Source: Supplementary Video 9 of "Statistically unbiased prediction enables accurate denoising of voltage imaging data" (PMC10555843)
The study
The authors develop a neural network that estimates each pixel from its neighbours in space and time, and test it on voltage imaging and other microscopy data.

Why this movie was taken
It tests the method on another kind of data, intravital imaging of flowing red blood cells in anaesthetised mice (offspring of H2B-GFP crossed with mTmG). Red blood cells labelled with the far-red dye DiD were injected through the tail vein. GFP, mT and DiD were excited at 488, 561 and 640 nm; from the markers, green should be H2B-GFP (nuclei), red mT (membranes) and blue DiD (red blood cells), but the colour key is not stated. Tissues named in the paper are ear skin, kidney and muscle; printed labels include "Ear skin 1" and "Thigh muscle", so clips follow one another. Confocal, 15 Hz recording; playback speed not stated. Scale bar 100 µm. Raw and SUPPORT-processed versions probably share the same view, with a horizontal white line as the boundary (inferred from the frames).

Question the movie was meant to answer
How do multi-colour recordings of tissue and moving blood cells compare before and after processing, in different organs?

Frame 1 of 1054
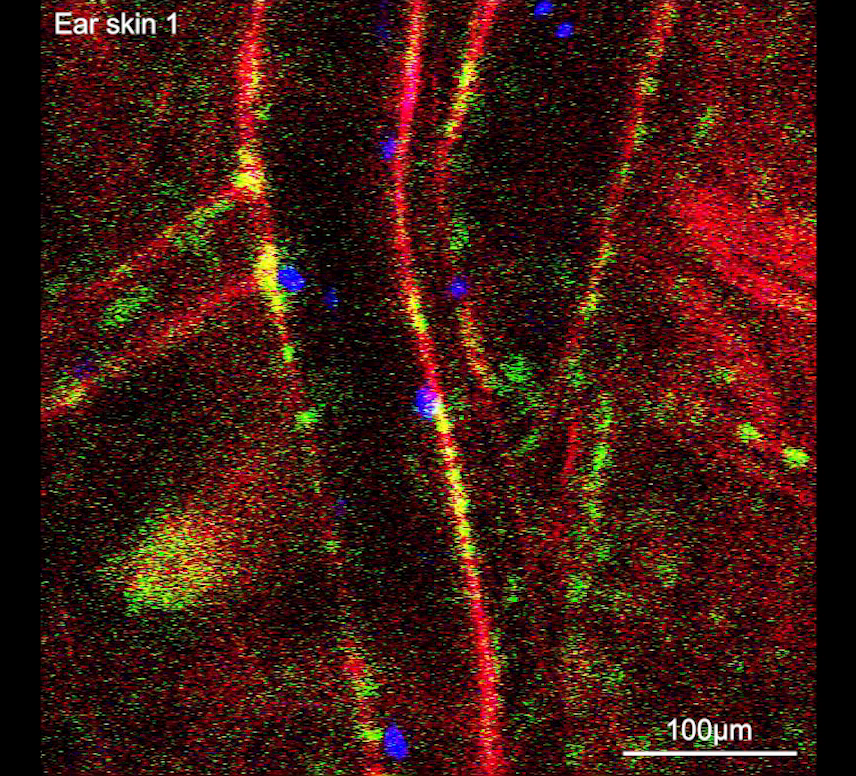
Blood is being carried through the skin of a living mouse ear, and the sparse DiD-labelled red cells act as tracers for it. Assuming the expected marker assignment, mT outlines the vessel walls and H2B-GFP marks nuclei strung along them, probably endothelial and mural cells. Two wide vessels run side by side, their dark lumens roughly 70–100 µm across where broadest. They may be an arteriole–venule pair, as is common in skin, but one frame cannot show flow direction or speed. A side branch opens into one of them.

The lumens look dark but are presumably full of blood. Most red cells are unlabelled, and mature mouse red cells have no nucleus to carry H2B-GFP. About ten DiD spots are visible, most of them in the lumens or against the walls, so labelled cells are in these vessels. Some spots exceed the roughly 6 µm of a mouse red cell, probably from blur, motion or clustering. The surrounding dermis holds scattered nuclei, mT-rich strands and a dense cellular mass that may be a hair follicle or gland.

At 15 Hz, successive frames should show which tracers circulate and which stay put against fixed tissue. Heavy photon noise, consistent with an unprocessed view, hides fainter cells and wall edges.

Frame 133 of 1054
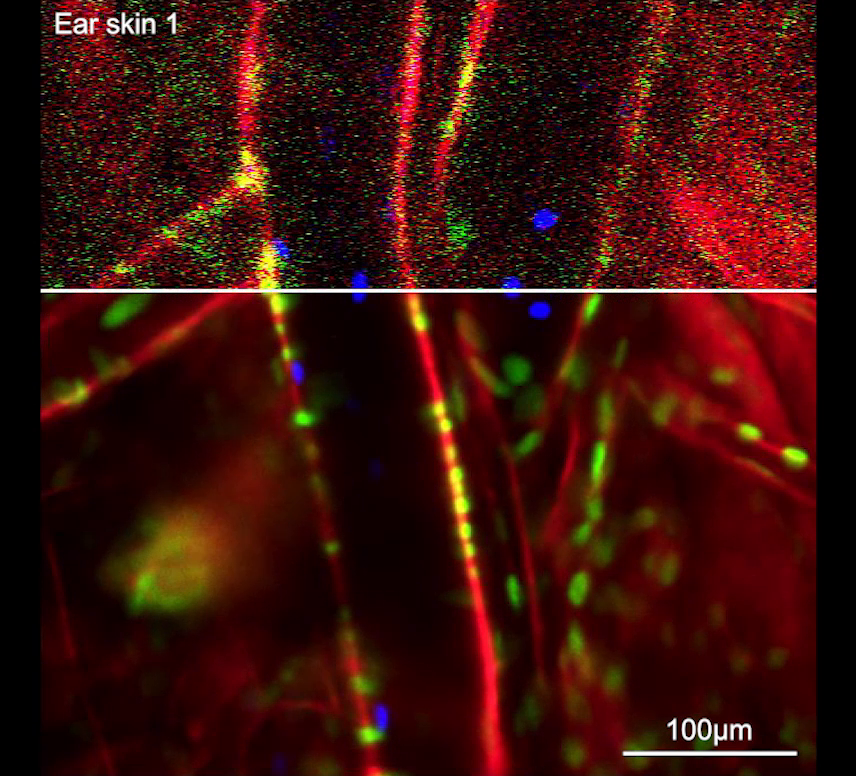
Blood runs in opposite directions through the two wide vessels, as expected of an arteriole–venule pair. DiD-labelled red cells are replaced too fast to follow by eye, but matched positions in successive images favour movement one way along the first vessel (57 matched pairs against 20 the other way) and weakly favour the reverse in its neighbour. The cell outlines agree. Those in the first vessel are stretched along its axis and those in the second flattened across it, which line scanning produces when cells move with or against the scan; other work reads flow in ear vessels from this distortion [PMC6048163]. If the recorded 15 Hz images are shown one after another, both flows are of the order of 1–2 mm/s. Labelled cells also appear in the side branch, which is therefore perfused.

The walls stay in place except for a slight shift every 28 frames or so, roughly 1.2 s on the same timing, probably breathing. Where SUPPORT processing replaces the raw view, H2B-GFP resolves into separate nuclei. They sit about 15 µm apart along one wall, perhaps mural cells cut across, while broader oval nuclei where the second vessel's walls converge suggest that its wall curves through the focal plane.

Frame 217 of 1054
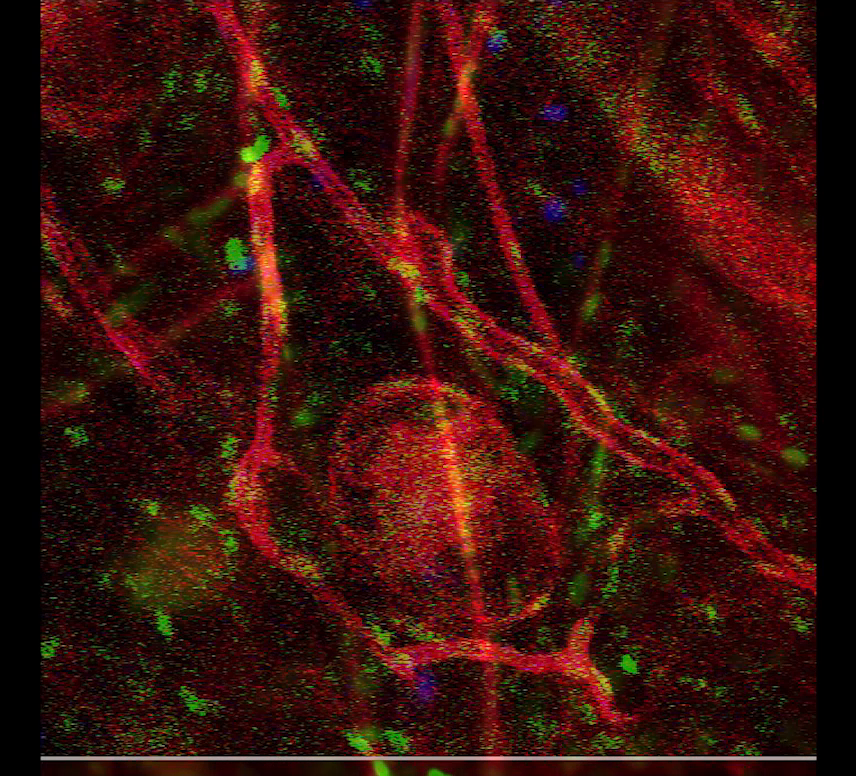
In the first ear field, flow continues with fresh DiD-labelled red cells in both wide vessels. Those in the first vessel remain elongated along its axis and those in its neighbour rounder, and over the whole clip successive positions support opposite flow in the two. The side branch seems to carry blood away from the first vessel: a labelled cell near its mouth is followed one image later by one over 100 µm farther out. That outflow, with the evenly spaced mural nuclei, favours the first vessel as the arteriole, though such pairs are few. Processing shows the branch as a tube with two mT walls and long oval nuclei aligned with it, probably endothelial.

The movie then dissolves to another field, so the new vessels are not growth or remodelling. Here the mT membranes outline a finer, branching network of microvessels, some with paired walls around a narrow lumen, probably capillaries and small venules. They run around a rounded, mT-rimmed body, perhaps a hair follicle or sebaceous gland, tissues that capillaries commonly supply. The straight, nucleated band crossing it is the fading wall of the earlier vessel. Because the fields overlap, the few faint DiD spots cannot yet be assigned to these vessels.

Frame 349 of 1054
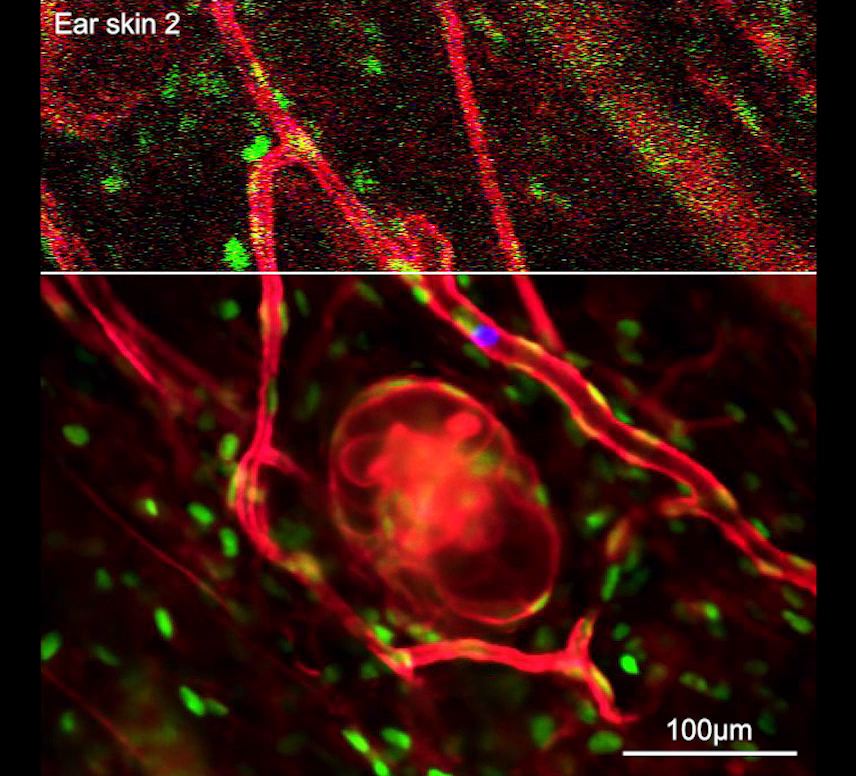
Blood passes from a narrow capillary into a wider vessel, and one DiD-labelled object shows the route. It can be followed image by image as it enters the field, runs along the capillary below the rounded body, turns up the nucleated branch, joins the wider vessel and moves off along it. If the recorded 15 Hz images are shown one after another, it travels at about 80 µm/s in the capillary, about 130 µm/s through the branch, and about 65 µm/s in the wider vessel. Slowing on entry to a broader channel suits a collecting venule, and capillaries and venules of mouse ear skin commonly run below 100 µm/s [PMC6048163].

The object is elongated in the capillary, about 18 by 11 µm, and rounder in the wider vessel, about 15 by 12 µm, as expected if a tight lumen squeezes it. It is larger than most labelled cells seen in the first ear field, so it could be a cluster, a blurred red cell or another cell that took up DiD.

The processed view reveals large, dark compartments with thin mT rims and peripheral nuclei inside the rounded body. Lipid-filled cells, sebaceous or fat, now seem likelier than a hair follicle itself. The tissue shifts briefly through focus every 30 frames or so, about 1.2 s, probably with breathing, and otherwise stays fixed.

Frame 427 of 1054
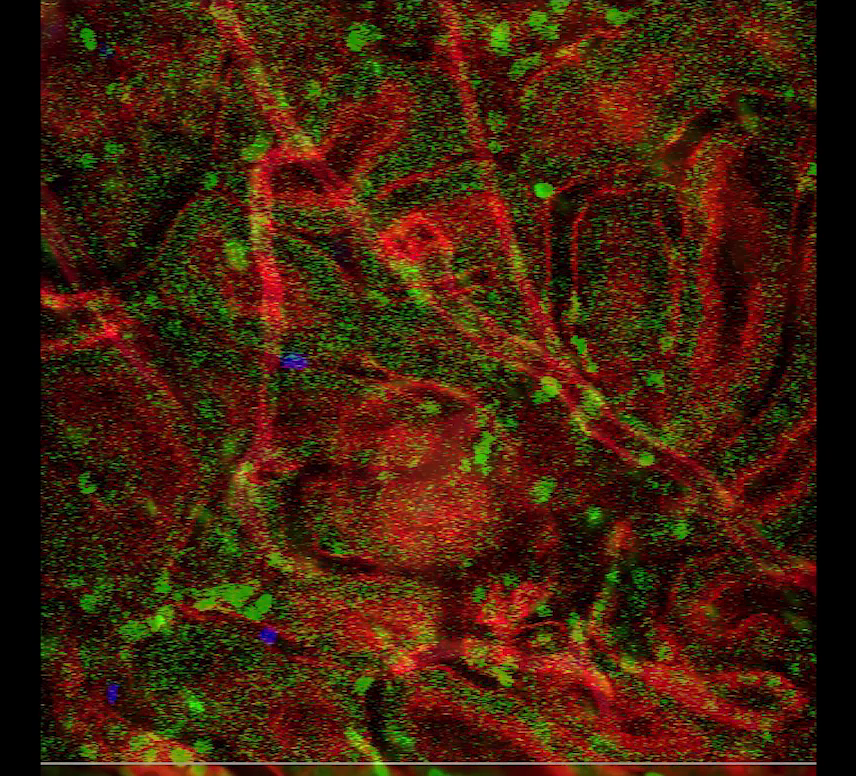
The same labelled object creeps along the wider vessel and leaves it through a curved side loop, slowing to about 45 µm/s if the recorded 15 Hz images are shown one after another. It enters the loop, rounds its top and crosses the main vessel. As the scene dissolves, its fading spot lies beyond the far wall, probably in a faint, deeper branch. Its unbroken track shows that this is one traveller, and its speed is in the range reported for capillaries and venules of mouse ear skin [PMC6048163].

That exit weakens my earlier venule reading: venules usually collect into larger trunks, whereas this route leads into a loop no wider than its source. The brief shift through focus recurs at the earlier interval, and the vessel walls and rounded, lipid-like body return each time without lasting change.

The incoming field is different tissue. Its mT membranes outline closely packed, curving, thick-walled profiles with dark seams, probably kidney tubules, with new DiD spots not yet assignable to vessels.

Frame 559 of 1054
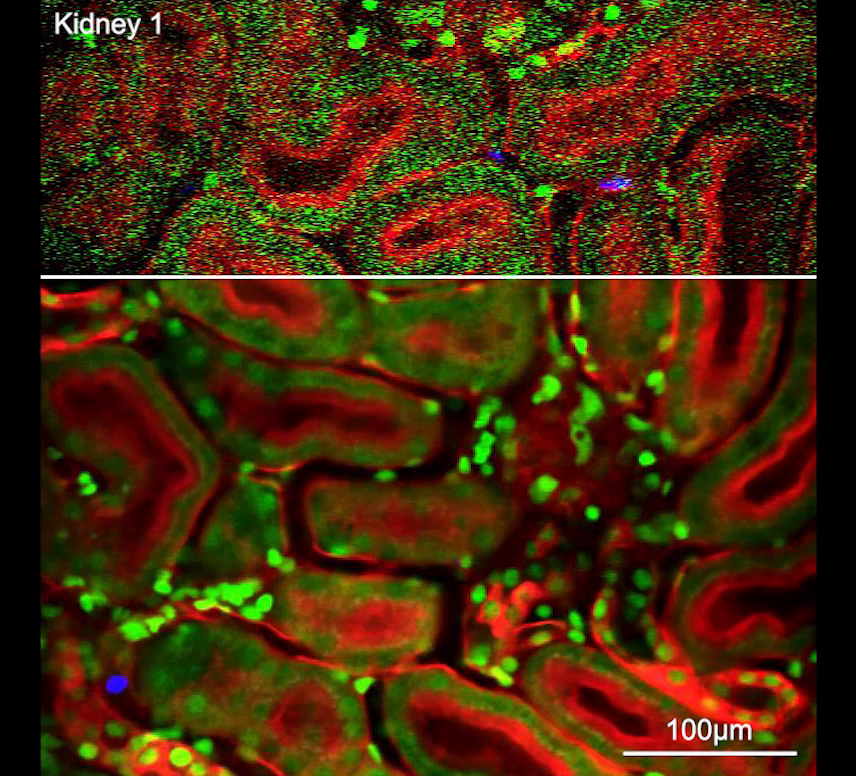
Blood is threading through the kidney cortex, now confirmed by the printed label, in narrow channels between the tubules. The dark seams noted earlier are probably peritubular capillaries, filled mostly with unlabelled blood. They are about 10–15 µm wide, and DiD-labelled red cells appear in several of them at changing positions. The exception is a small, faint spot beside one nucleus, which returns to the same place and is probably dye held by a tissue or wall cell. This close contact lets the capillaries take up the water and solutes that tubules reclaim.

Most tubules carry a thick mT-rich band around the lumen, as expected for the brush border of proximal tubules. Their hazy cytoplasm is probably autofluorescence from mitochondria-rich cells. Profiles with thinner walls, brighter mT and closely spaced nuclei may be distal or collecting segments.

The kidney is carried through focus five times at nearly even spacing, about every 30 frames. That is roughly 1.2 s if the recorded 15 Hz images are shown one after another, so breathing is the likely driver. Many lumens look open each time and then narrow again, while the nucleated mT-rich tuft changes outline with them. The last shift ends partway through a scan, so for a moment only the upper part of the field shows it.

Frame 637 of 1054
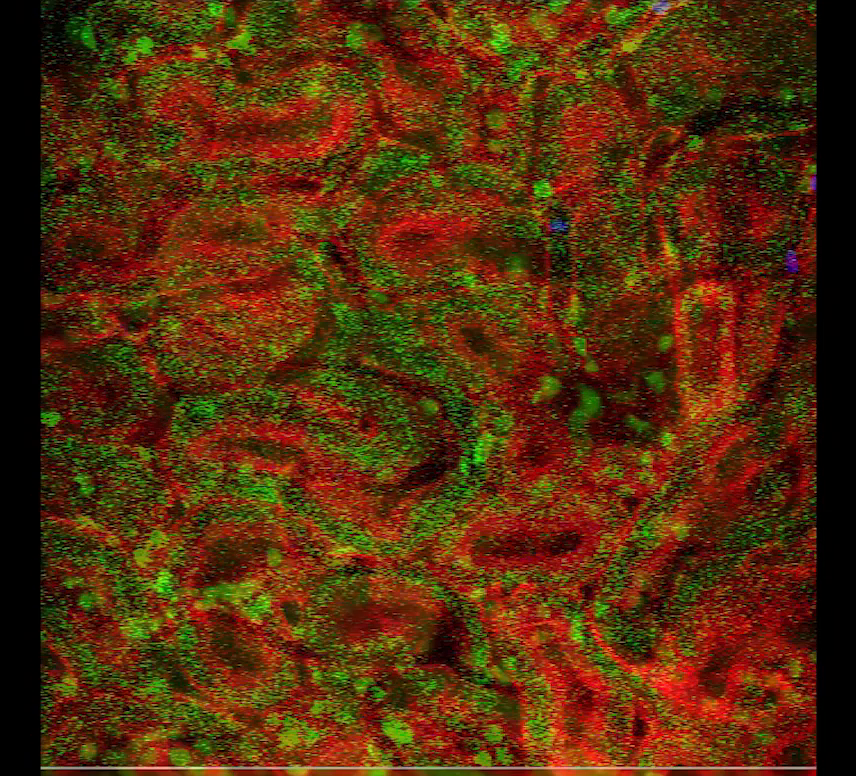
The kidney keeps being rocked through the focal plane while blood flows between its tubules. Two more shifts follow at the earlier spacing of about 30 frames and reach a similar depth. Each time the proximal-like tubules go from lumenless or slit-like profiles to open lumens and return to nearly the same outlines. Swelling and refilling would not restore every profile so exactly, so breathing, more than tubular fluid flow, is the likely driver. The displaced plane probably cuts nearer the tubule midlines.

That second plane also refines my "tuft": it becomes rounded, thick-walled, nucleated profiles about 35 µm across beside a slender mT-rich tube, perhaps a branching arteriole. A glomerulus remains possible, though no capsule is evident.

DiD-labelled red cells come and go in the intertubular channels, recurring at several points along the lower-left tubule's edge, probably different cells using one capillary route.

The final tissue change is a dissolve to another tubule-rich field, presumably kidney, where overlap prevents assigning DiD spots to vessels.

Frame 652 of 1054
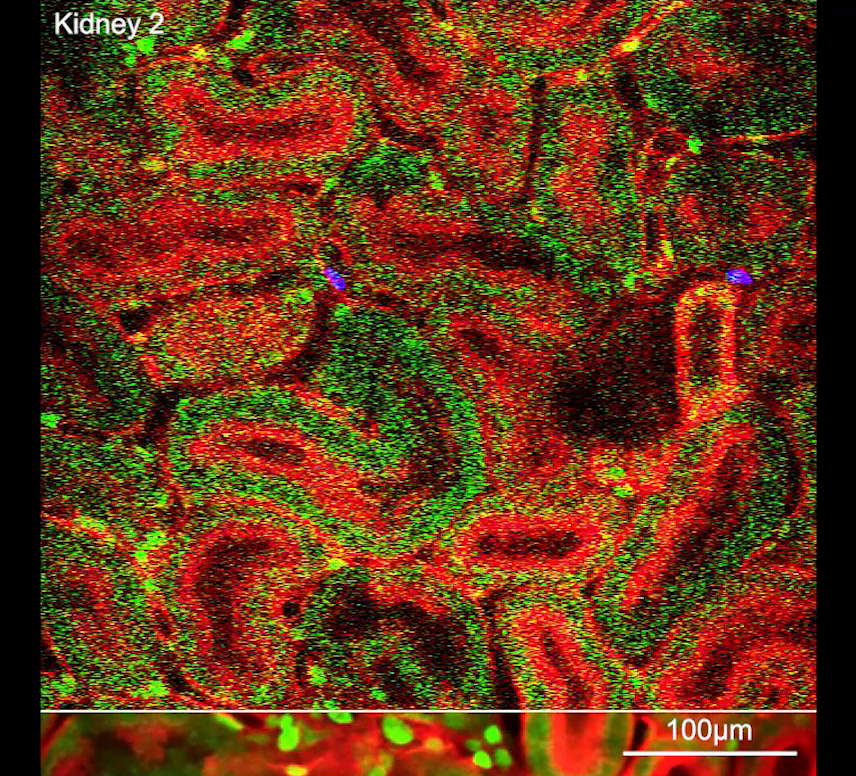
The printed label confirms a second kidney field, and its tubules rise or sink through the focal plane and return while blood passes between them. One proximal-like tubule shows this well: its mT-rich band encloses two separate round lumens at the height of the shift, then a single elongated lumen about 60 µm long. The thin-walled profile beside the dark area changes in the same way, from two small lumens to one slot. Epithelium could not split and rejoin so fast, so the plane is probably cutting first the two limbs and then the bend of a curved tubule. Breathing remains the likely cause, given the regular shifts of the first kidney field.

As the motion settles, a DiD-labelled red cell advances about 14 µm around the end of that thin-walled tubule in short, even steps. Another, stretched along a dark channel, appears where several tubules meet, supporting peritubular capillary flow. The clustered nuclei that fade away belonged to the previous field.

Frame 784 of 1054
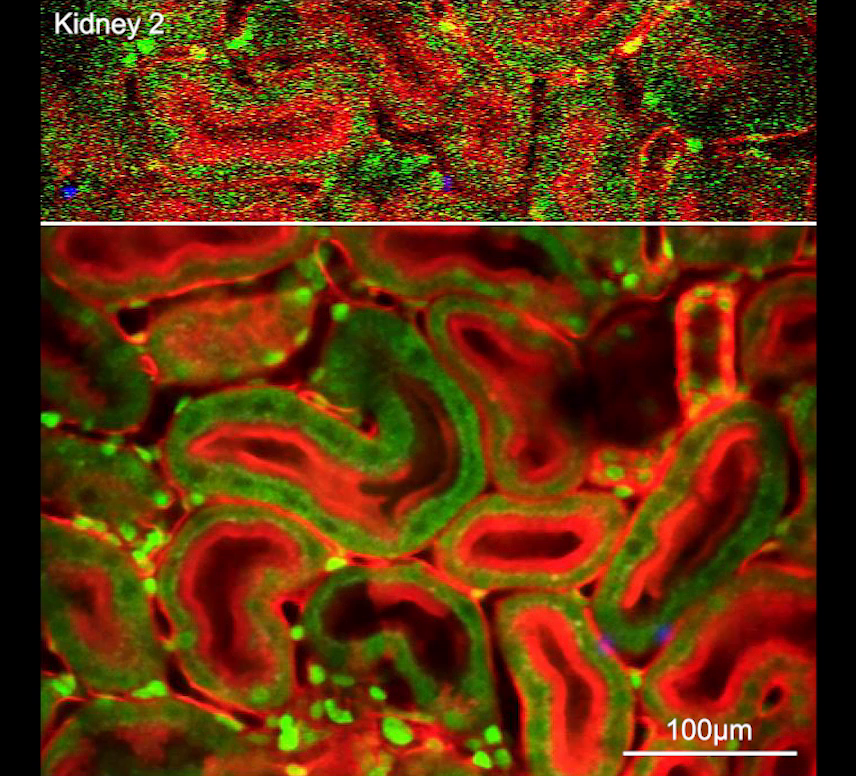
The kidney makes three more excursions through the focal plane, spaced about 37 frames apart, which makes breathing the best explanation. If the recorded 15 Hz images are shown one after another, that is one about every 1.5 s. The same proximal-like tubule again shows two lumens, then one, and its neighbours regain their resting outlines. When a shift begins or ends mid-scan, part of the field is displaced before the rest.

With processing, proximal-like tubules show a thick mT-rich brush-border band facing the lumen and hazy cytoplasm, in places with dark, round gaps. These gaps are probably nuclei with little H2B-GFP, which supports autofluorescent cytoplasm; in the first kidney field some tubules instead held dim nuclei, so the reporter level varies. The bright nuclei lie mainly between tubules, probably in endothelial and interstitial cells, and in the thin-walled distal or collecting segments.

The red cell that rounded the thin-walled tubule travels on along the rim of the broad dark area, about 125 µm/s on the same timing, so that rim is a perfused channel, probably a capillary. Other DiD-labelled red cells keep changing position between tubules, including two beside one tubule's rounded end.

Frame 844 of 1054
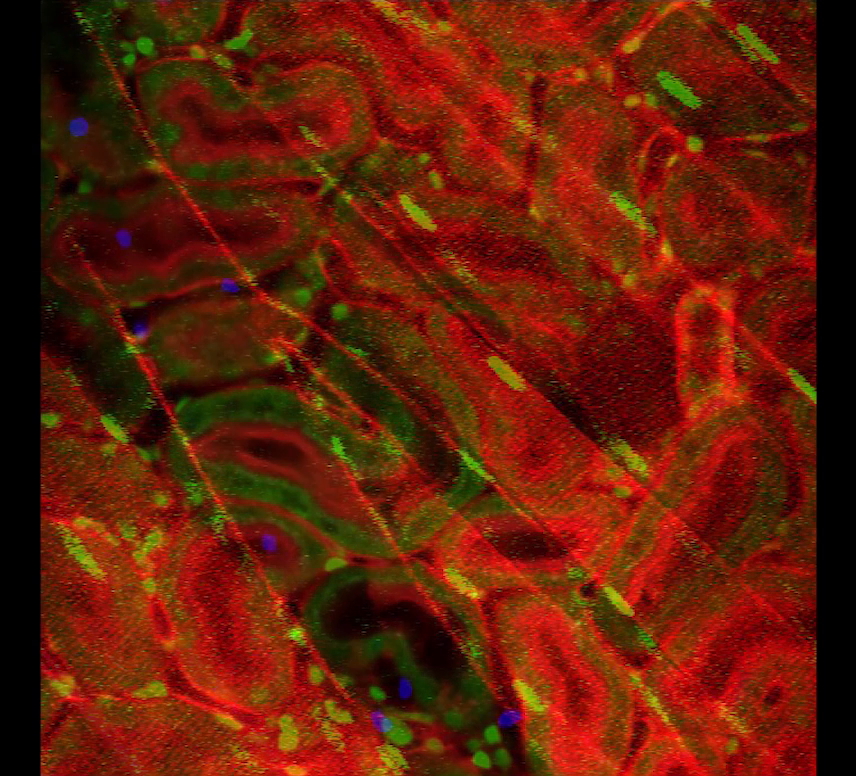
The kidney rides through two more excursions, at the spacing seen before, as the movie moves toward another tissue. Each one works as a run of optical sections through one tubule bed. The S-shaped proximal-like tubule at rest shows a broad mT-rich sheet, probably brush border grazed face-on. On the way into the shift this opens into a continuous lumen, at its height only separate slits remain, and the same views then recur in reverse. The short tubule beside it goes from one lumen to two and back. Both excursions repeat this order, and resting outlines return each time, so breathing still fits better than a change in tubule shape.

DiD-labelled red cells keep moving between tubules and remain bright after processing.

The incoming tissue is probably muscle: long parallel mT-lined bands, likely fibres, with stretched nuclei aligned to them. About six DiD spots seem to belong to one dark, mT-bordered strip roughly 70 µm wide, probably a larger vessel running along the fibres; two more are red cells of the fading kidney. One overlapping view cannot show its flow.

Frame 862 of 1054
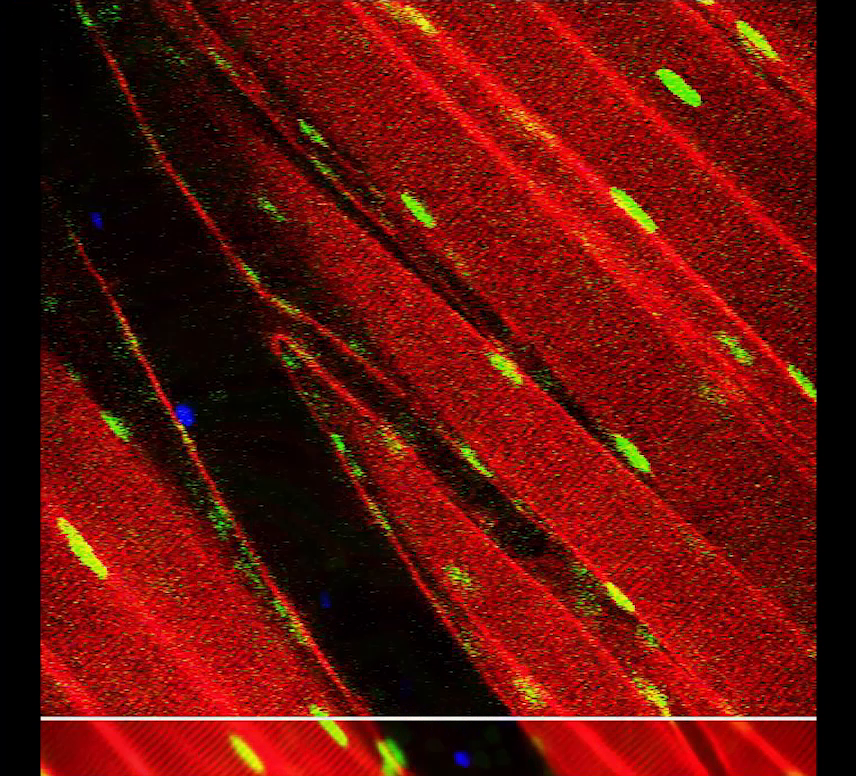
Blood in the muscle is flowing along the wide vessel toward the fork, where the walls of a narrower channel merge with it, and on past it. That direction suits a collecting venule, although no DiD-labelled cell has yet been seen in the narrow limb to prove that it drains inward.

As the kidney fades, a small DiD-labelled red cell away from the wall advances about 55 µm per sampled step. A larger object, over 10 µm across, hugs the mT-lined wall and covers half that distance. If the recorded 15 Hz images are shown one after another, the two move at about 0.7 and 0.3 mm/s. Laminar flow is slowest at the wall, which may be enough to explain the lag; a dye-bearing leukocyte rolling on endothelium is possible, but nothing here identifies one.

Long parallel fibres with mT-rich borders and elongated, aligned H2B-GFP nuclei confirm skeletal muscle. Fine cross-striping in the processed strip probably reflects the sarcomere-spaced T-tubule membranes.

